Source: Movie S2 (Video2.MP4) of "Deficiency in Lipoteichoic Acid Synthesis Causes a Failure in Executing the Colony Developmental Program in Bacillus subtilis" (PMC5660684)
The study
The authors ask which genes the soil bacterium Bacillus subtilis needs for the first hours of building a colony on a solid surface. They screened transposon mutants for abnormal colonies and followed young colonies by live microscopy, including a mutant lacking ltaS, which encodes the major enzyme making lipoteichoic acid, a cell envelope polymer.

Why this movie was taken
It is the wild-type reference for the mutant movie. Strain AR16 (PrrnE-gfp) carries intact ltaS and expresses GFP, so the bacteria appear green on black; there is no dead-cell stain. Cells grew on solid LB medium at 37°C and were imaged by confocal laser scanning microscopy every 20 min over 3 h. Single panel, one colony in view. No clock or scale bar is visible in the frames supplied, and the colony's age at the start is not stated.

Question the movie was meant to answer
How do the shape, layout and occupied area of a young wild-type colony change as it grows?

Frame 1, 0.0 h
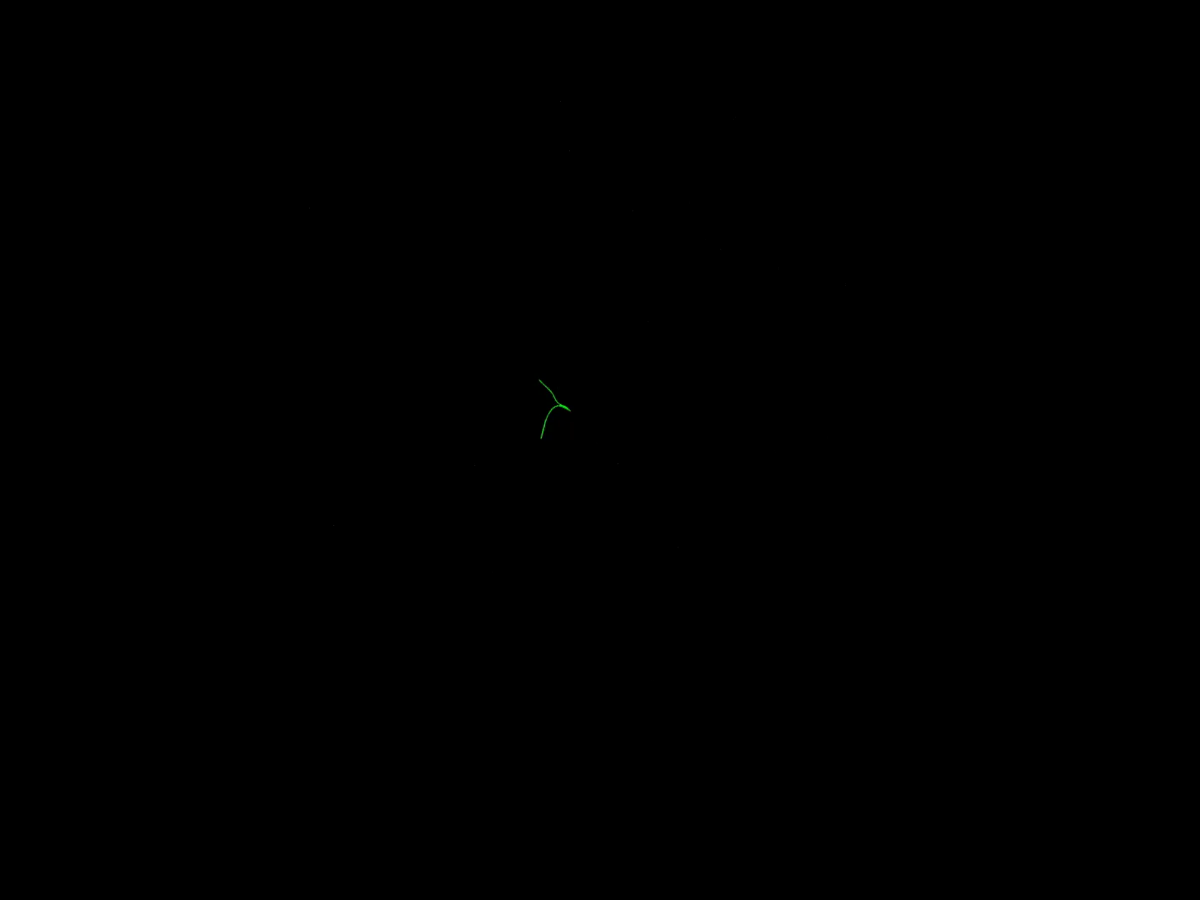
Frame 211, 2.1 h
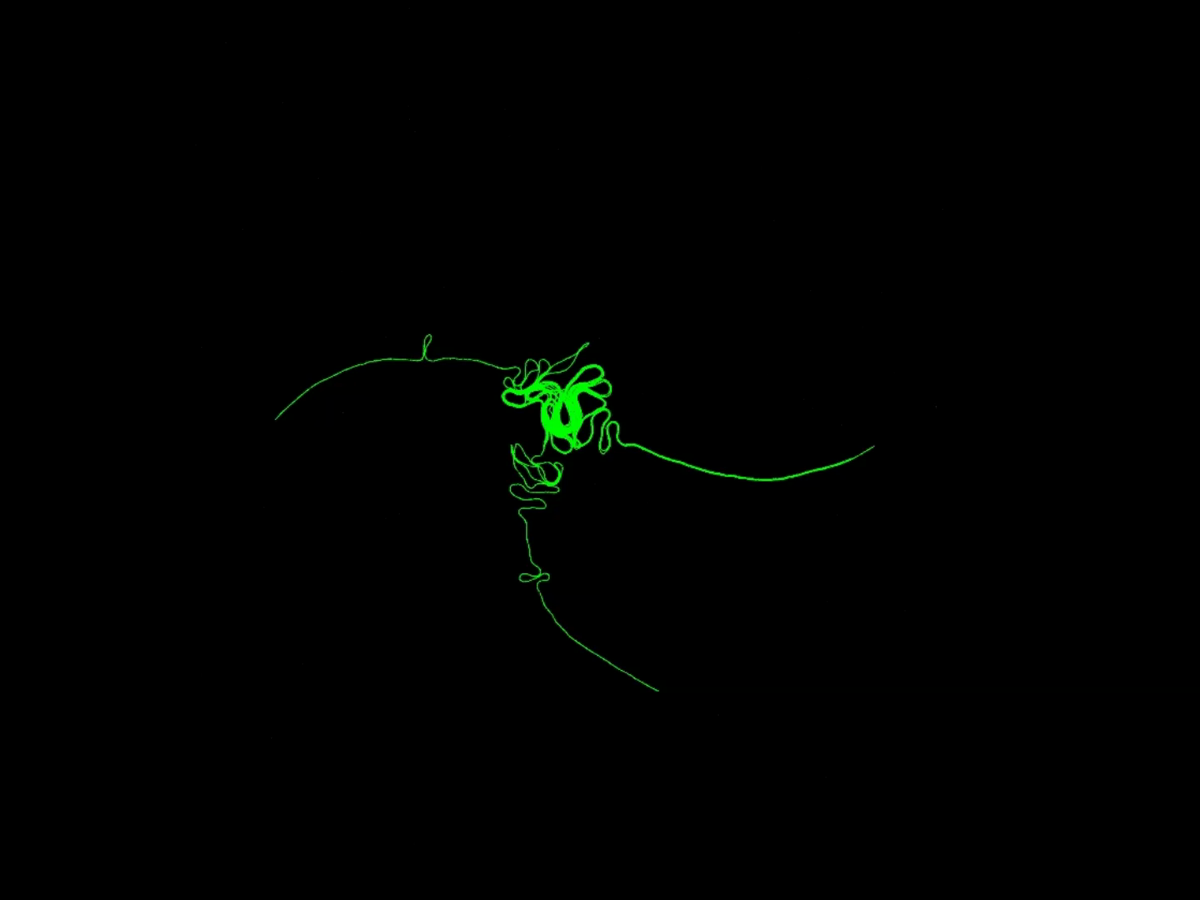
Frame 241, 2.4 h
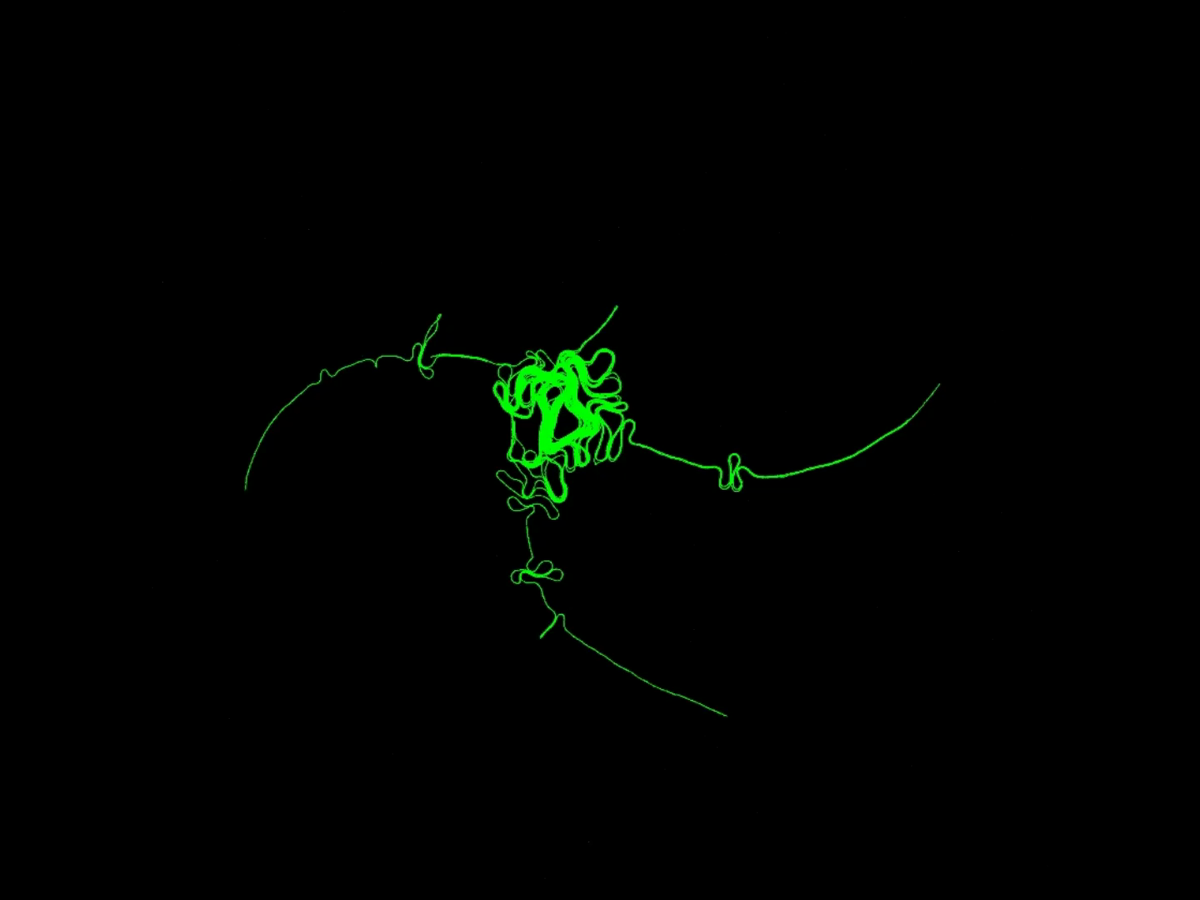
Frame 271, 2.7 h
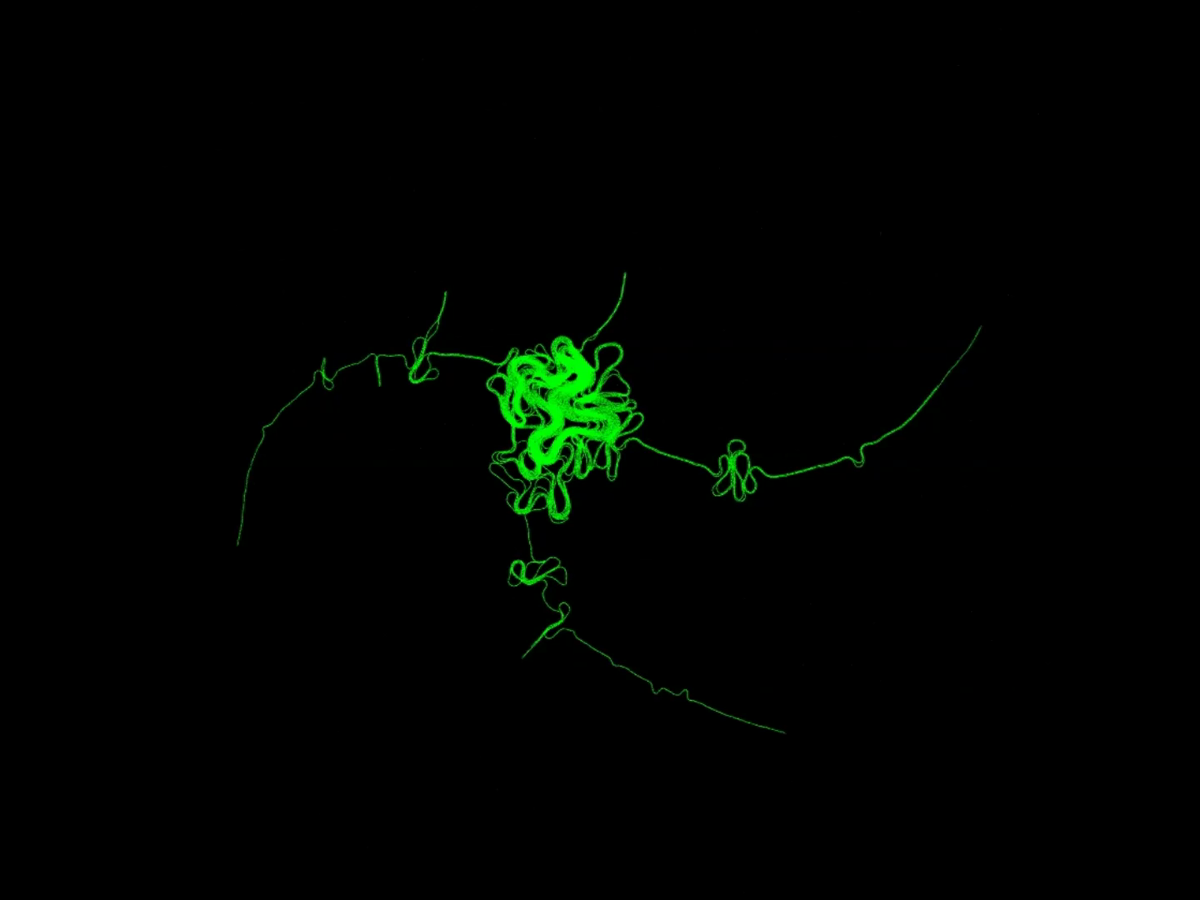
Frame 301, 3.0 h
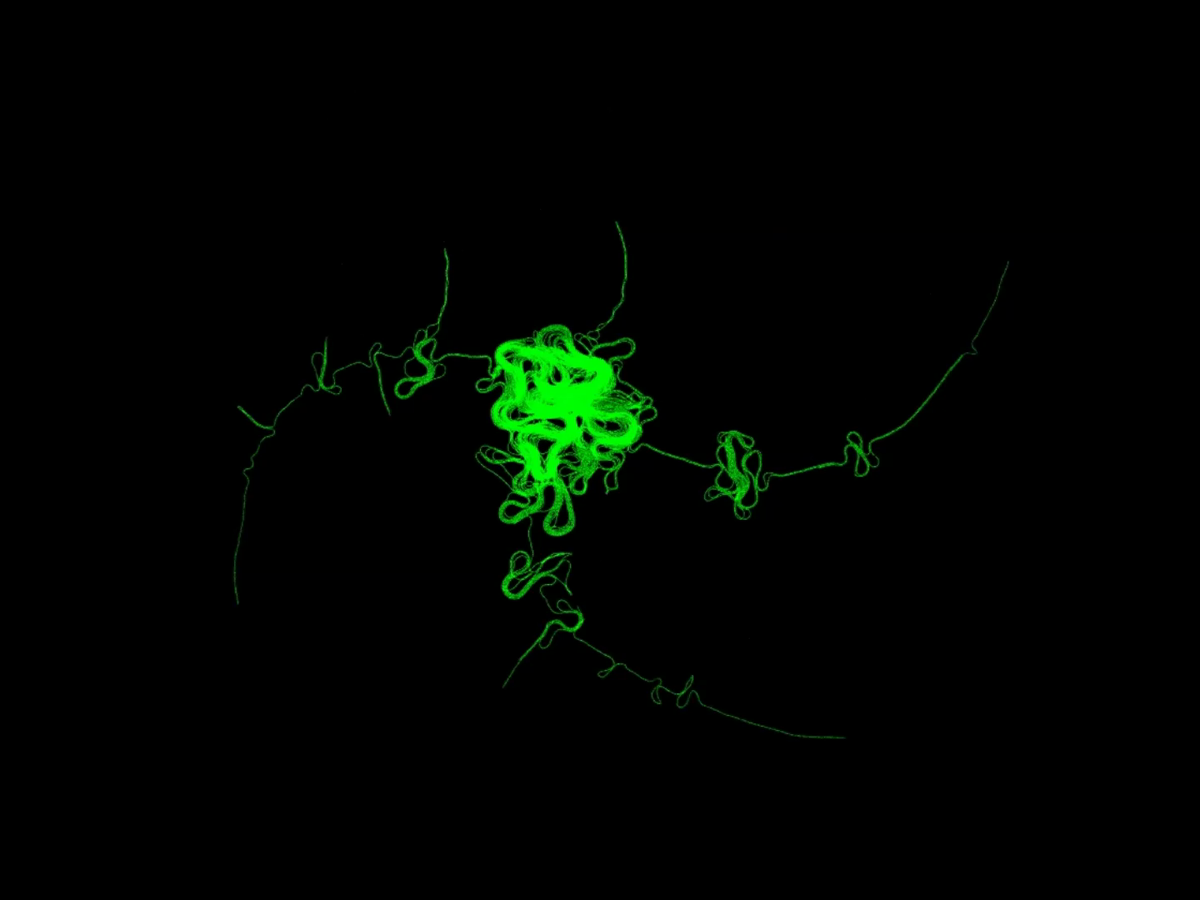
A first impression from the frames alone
The arms follow the track laid by their tips, so turning is set near the tip. The place each tip occupied at 2.1 h is still crossed by the arm at 2.4 h and later, and the 2.4 h tip positions still lie on or close to the arms afterwards, apart from local kinks. The curved arms therefore do not sweep sideways as whole beams. New curvature seems to be added only in the advancing terminal zone and then held by the agar. This narrows the explanation of the shared turn: a handed force should act mainly where the chain still slides and can rotate, near the tip, instead of bending the whole arm.

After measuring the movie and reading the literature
Bacterial chain arms keep the path tips laid
In one young Bacillus subtilis colony, the stretches of three curved arms already laid on the agar stayed put apart from kinks and loops, so each new bit of their shared bend appeared only where the tip had newly advanced.

First, what is untested. Nothing here measures grip, torque or rolling of cells, so what holds the path, and where the handed force acts, remain inference.

What is seen: a wild-type B. subtilis colony sends out three long chains whose tips turn counterclockwise on screen in 15 of 15 steps. Either the arms swing sideways or the tips steer and leave a trail. In this colony they leave a trail.

I traced the arms and measured how far each old arm lay from its successor. Image drift must be removed: the 7 px jump between frames 181 and 211 is one shared shift, opposite in handed sense on left and right arms. To avoid circularity I estimated drift from two arms and tested the third. In the claimed window (211-301) the old tip lay 0.2-0.8 px from the later arm in 9 of 9 arm-intervals, with advances of 56-89 px. A simulated whole-arm bend left 7.9-49 px in 8 of 9; the ninth is uninformative because that tip hardly turned. Across the movie, 20 of 21 offsets were within 2 px, worst 2.3; the earliest interval has little power.

Against strict fixity, kinks and loops displace parts of the arms by 6-10 px, some tips were 3.5-4.3 px off after longer spans, and only 56-76% of the path stayed within 3 px then. The trail is kept, then locally buckled.

Movie S5 has agar texture for independent registration. In 3 of 3 usable intervals its marked arm kept its path to a median 0.4-0.5 px. The marked tip lineage also shows lengthwise motion: its rear moved outward about 47, 26 and 52 px, then inward 8-14 px. In that one arm, chain near the tip slides out like a rope in a pipe, while chain farther back eventually moves toward the hub. S8 (lytE) agrees in an overlay only; S1 (ltaS) shows sideways motion but has no landmarks; S6 could not be registered.

So the observation stands, and so does the statement that new bend appears in the advancing zone. That the handed force itself sits near the tip does not follow: a torque along the whole chain could show only at the freer end. Wild-type colonies in Figs 1 and 2C do not all bend obviously one way, so I claim no general handedness.

The paper reports tip-driven extension and mentions arm trajectories under YmdB, but not path persistence. The nearest opened work, friction-localised buckling in B. subtilis chains (PMC6533293), makes the result expected. What is left is a clean measured constraint. Photo-marking several positions per arm, with rolling tracked, would decide the rest.

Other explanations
1. Whole arm bends or sweeps: predicts 6-49 px residuals in 16 of 21 arm-intervals; measured 0.2-2.3 px. Not excluded in 91->121 left/right or 241->271 left, where prediction is too small. <3% for the window claimed.
2. Fixity created by alignment: leave-one-arm-out and agar-texture registration in S5 agree; <3%. Only translation was fitted.
3. Everything behind the tip glued lengthwise: contradicted in 1 arm by outward then inward motion of the label rear; <10%. Label growth at its edge by new Dronpa synthesis is a caveat.
4. Curvature stored in cell walls, not held by agar: not excluded; chain slid through an only gently curved path; ~15-20%.
5. Handed torque along the whole chain, expressed only at the freer end: untested; ~50%.
6. Agar texture, tilt or shared directional cue causes the turn: three differently directed arms turn the same way, and S5 and S8 look alike by eye, which argues against it. But wild-type arms in Fig 1 and Fig 2C do not all show an obvious same-sense bend by eye, so generality of the shared turn is unproved. Absolute handedness could be mirrored by display.

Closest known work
Nearest opened: PMC6533293 (Nat Commun 2019, passages). Same: chains of B. subtilis, tip-to-centre compression from friction, outward axial velocity, local buckling. Left as new: measured lack of sideways motion of spontaneously curved arms and tip-zone writing of the bend.
PMC4183962 (PeerJ 2014, passages): cites B. mycoides as gradually reorienting the tips of chained cells, and suggests friction prevents distal ends of B. subtilis chains sliding. Same: direction set at tips. Differs: media compression; here a B. subtilis distal chain does slide in 1 marked arm.
PMC3855686 (passages): B. mycoides chiral filaments redirected by force; other species, imposed cue.
PMC3445799 (passages): B. mycoides strains turn left or right and extend mainly at filament edges; other species.
PMC8561393 (abstract only): E. coli colony-scale chirality.
PMC5660684 (source, opened): tip-driven extension only. Mamou 2016 (parent study) was not found, so not read; it may show arm trajectories.

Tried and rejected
The raw 7 px shift at 181->211 is drift. My first fit used the arm under test; replaced by leave-one-arm-out, which raised the worst tip offset from 1.1 to 2.3 px. My first control covered 15 arm-intervals and no fit; now all 21 with fit. My first S5 label-rear value of 0 px was a method floor; signed measurement gives -8 to -14 px. S5 80->110: no overlap, because the rear moved ~47 px outward, so no path test there. First S5 script crashed after its overlay. S6 background correlation was 0.1-0.3 in most steps. S1 rejected as a clean negative for lack of landmarks. S8 not traced. Micrometres and rates not given: the 151->181 advance (110-114 px, against 39-54 before) may hide a missing timepoint. Search covers open PMC only.

